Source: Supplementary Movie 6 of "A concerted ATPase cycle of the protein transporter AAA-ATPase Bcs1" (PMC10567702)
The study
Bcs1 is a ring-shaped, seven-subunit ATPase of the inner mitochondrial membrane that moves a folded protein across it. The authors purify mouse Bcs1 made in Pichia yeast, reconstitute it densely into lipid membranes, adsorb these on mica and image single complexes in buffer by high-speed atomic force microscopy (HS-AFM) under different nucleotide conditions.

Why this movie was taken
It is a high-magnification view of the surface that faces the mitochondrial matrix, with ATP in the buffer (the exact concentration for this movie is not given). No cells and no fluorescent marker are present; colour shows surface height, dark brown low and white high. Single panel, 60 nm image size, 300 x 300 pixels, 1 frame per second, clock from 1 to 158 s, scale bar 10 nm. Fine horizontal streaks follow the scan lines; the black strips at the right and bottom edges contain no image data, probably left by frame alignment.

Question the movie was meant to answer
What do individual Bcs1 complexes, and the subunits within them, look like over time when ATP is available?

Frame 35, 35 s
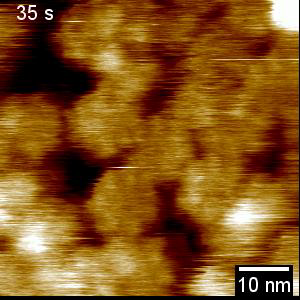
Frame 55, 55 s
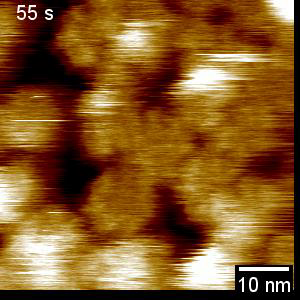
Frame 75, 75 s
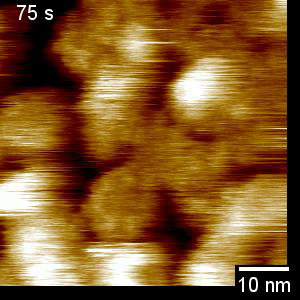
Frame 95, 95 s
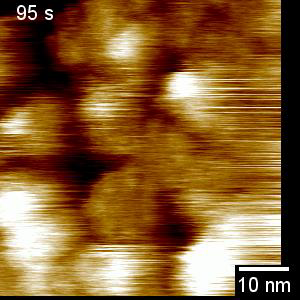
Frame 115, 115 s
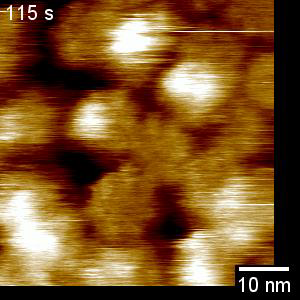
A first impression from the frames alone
One heptamer repeatedly rises as a whole into a dipped ring and returns to flat, while touching rings stay put. Raised scans occur at 17-18, 30-31, 83, 90 and 134 s, 7 of 158 scans. The 18 s and 90 s frames show the full face raised, rounder and narrower, with a central depression (clear at 90 s). Adjacent complexes do not rise with it. This is the best candidate for an ATPase step of a single ring, and it appears all-or-none within the face. The nucleotide assignment (flat = ATP-bound, raised = ADP-bound or empty) is inferred from the study's other nucleotide conditions.

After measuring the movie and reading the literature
Single Bcs1 ring flips up and back
One seven-part protein machine in the membrane jumps, in 7 of 158 scans, from a flat disk to a taller, narrower ring and back while the rings touching it stay flat; this is the cycle in ATP that the paper itself reports, using this same complex as its example.

Bcs1 is a seven-subunit ring that uses ATP to pass a folded protein through the inner mitochondrial membrane. The question is whether one ring here really rises as a unit and falls back, and whether that is new.

What this movie cannot test comes first: nucleotide state is not measured, ATP and force were not varied, and there is no dead mutant.

The event is real, for one ring in 7 of 158 scans (17, 18, 30, 31, 83, 90, 134), five episodes. These stand 5-15 noise SD above baseline; outside the streaked opening no other scan exceeds 3.1 SD. The low state is a broad flat disk, the raised state a narrower ring with a dip in 6 of 7 scans. The full face is not raised in all: scans 30 and 31 are cut in mid-ring, each by a step between two successive lines, nominally 3.3 ms. Two transitions are few, and fast sequential motion is not excluded.

The two touching rings do not rise with it, apart from 3.0 SD once at the upper left; rings further left and right are too noisy to judge.

Similar events occur in both other ATP movies opened. A strict shape test keeps 47 hits in Movie 5 and 41 in Movie 7, each over 10 positions, against one blurry hit in ATPγS and none in apo or ADP. About half and a third of the earlier hits failed that test, and the filters were tuned after earlier versions misfired, so the contrast is qualitative. It disfavours debris and feedback artefacts.

The paper's assignment fits: low disk with ATP, high ring as apo/ADP. Its dwell times predict about 8.5 raised scans at one line; I count 6. Two episodes spanning two scans are longer than a 0.32 s dwell would favour, but the ATP level is unknown.

This is not new. Figure 2d shows this same ring, matching frames 82-84 by eye, labelled ATP, ADP/Apo, ATP, and Supplementary Figure 2 plots each subunit's height. Figure 3 gives line scans with ATPγS and dwell times at seven ATP levels; Figure 4 shows zero lag in 178 traces. Later cryo-EM found only uniform ATP or ADP rings during hydrolysis.

What remains is minor: one touching ring shows 0 events against 7 here, a hint of unequal activity resting on two rings, which damage or crowding explains equally well.

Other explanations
1. Loose particle or debris landing on the ring (about 2%). For: mobile bright particles in the field; single streaks in f18, 30, 83. Against: same centre each time, round dipped shape in 6 of 7 scans, return to the same disk, many like events in two ATP movies.
2. Line-flattening, feedback or force artefact (about 2%). For: steps lie along scan lines; f5-13 are streaked. Against: the rise is confined to one ring while the 2 touching rings do not rise with it; 1 blurry strict hit in ATPγS. Force was not varied.
3. Tip-induced switching without turnover (about 1%). Against: the paper's dwell depends on ATP and is static in ATPγS. Not testable here.
4. Sequential subunit motion faster than one line: not excluded by this movie. It is a rival to 'all-or-none', not to the ATPase cycle. The paper finds zero lag in 178 of 178 traces and limits it to 270 µs across the ring, or <30-40 µs per step if sequential.

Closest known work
PMC10567702 (source, opened): same ring, same event, same interpretation. Left as new: only the list of the other raised scans of this ring and the two mid-frame transitions, which add counts, not biology.
PMC11143374 (passages opened): cryo-EM of mouse Bcs1L during hydrolysis finds uniform ATP or ADP conformations without detectable mixed intermediates; same all-or-none conclusion, no time series.
PMC12219900 (passages opened): cites the source for concerted change; yeast Bcs1-Rip1 structures.
PMC5984625 (ClpB) and PMC6917787 (Abo1): abstracts only; HS-AFM of AAA rings with spiral or asymmetric changes.

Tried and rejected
First ROI too low (y 222), mixed in debris and gave false peaks at f47-52; recentred. Blob detector did not separate conditions (ATPγS 0.54 against 0.64-0.87 per 1000 nm2 per s); discarded. Template alone gave 135 ATPγS hits. Edge, baseline and confinement filters cut this to 4 and kept 6 true scans here plus false f11. The displayed Movie 5 and 7 hits then included ring-to-ring brightening and blurs, so a strict shape test was added: 95 to 47, 64 to 41, ATPγS 4 to 1, here 7 to 6. The strict set shown still has some blurred patches (e.g. Movie 5 f18 and f362, Movie 7 f119) and can count one dwell twice. Filters were set after seeing false hits; scales of Movies 2 and 3 are approximate and grey scales differ, so rates are qualitative. Partial event f31 is missed by the detector.

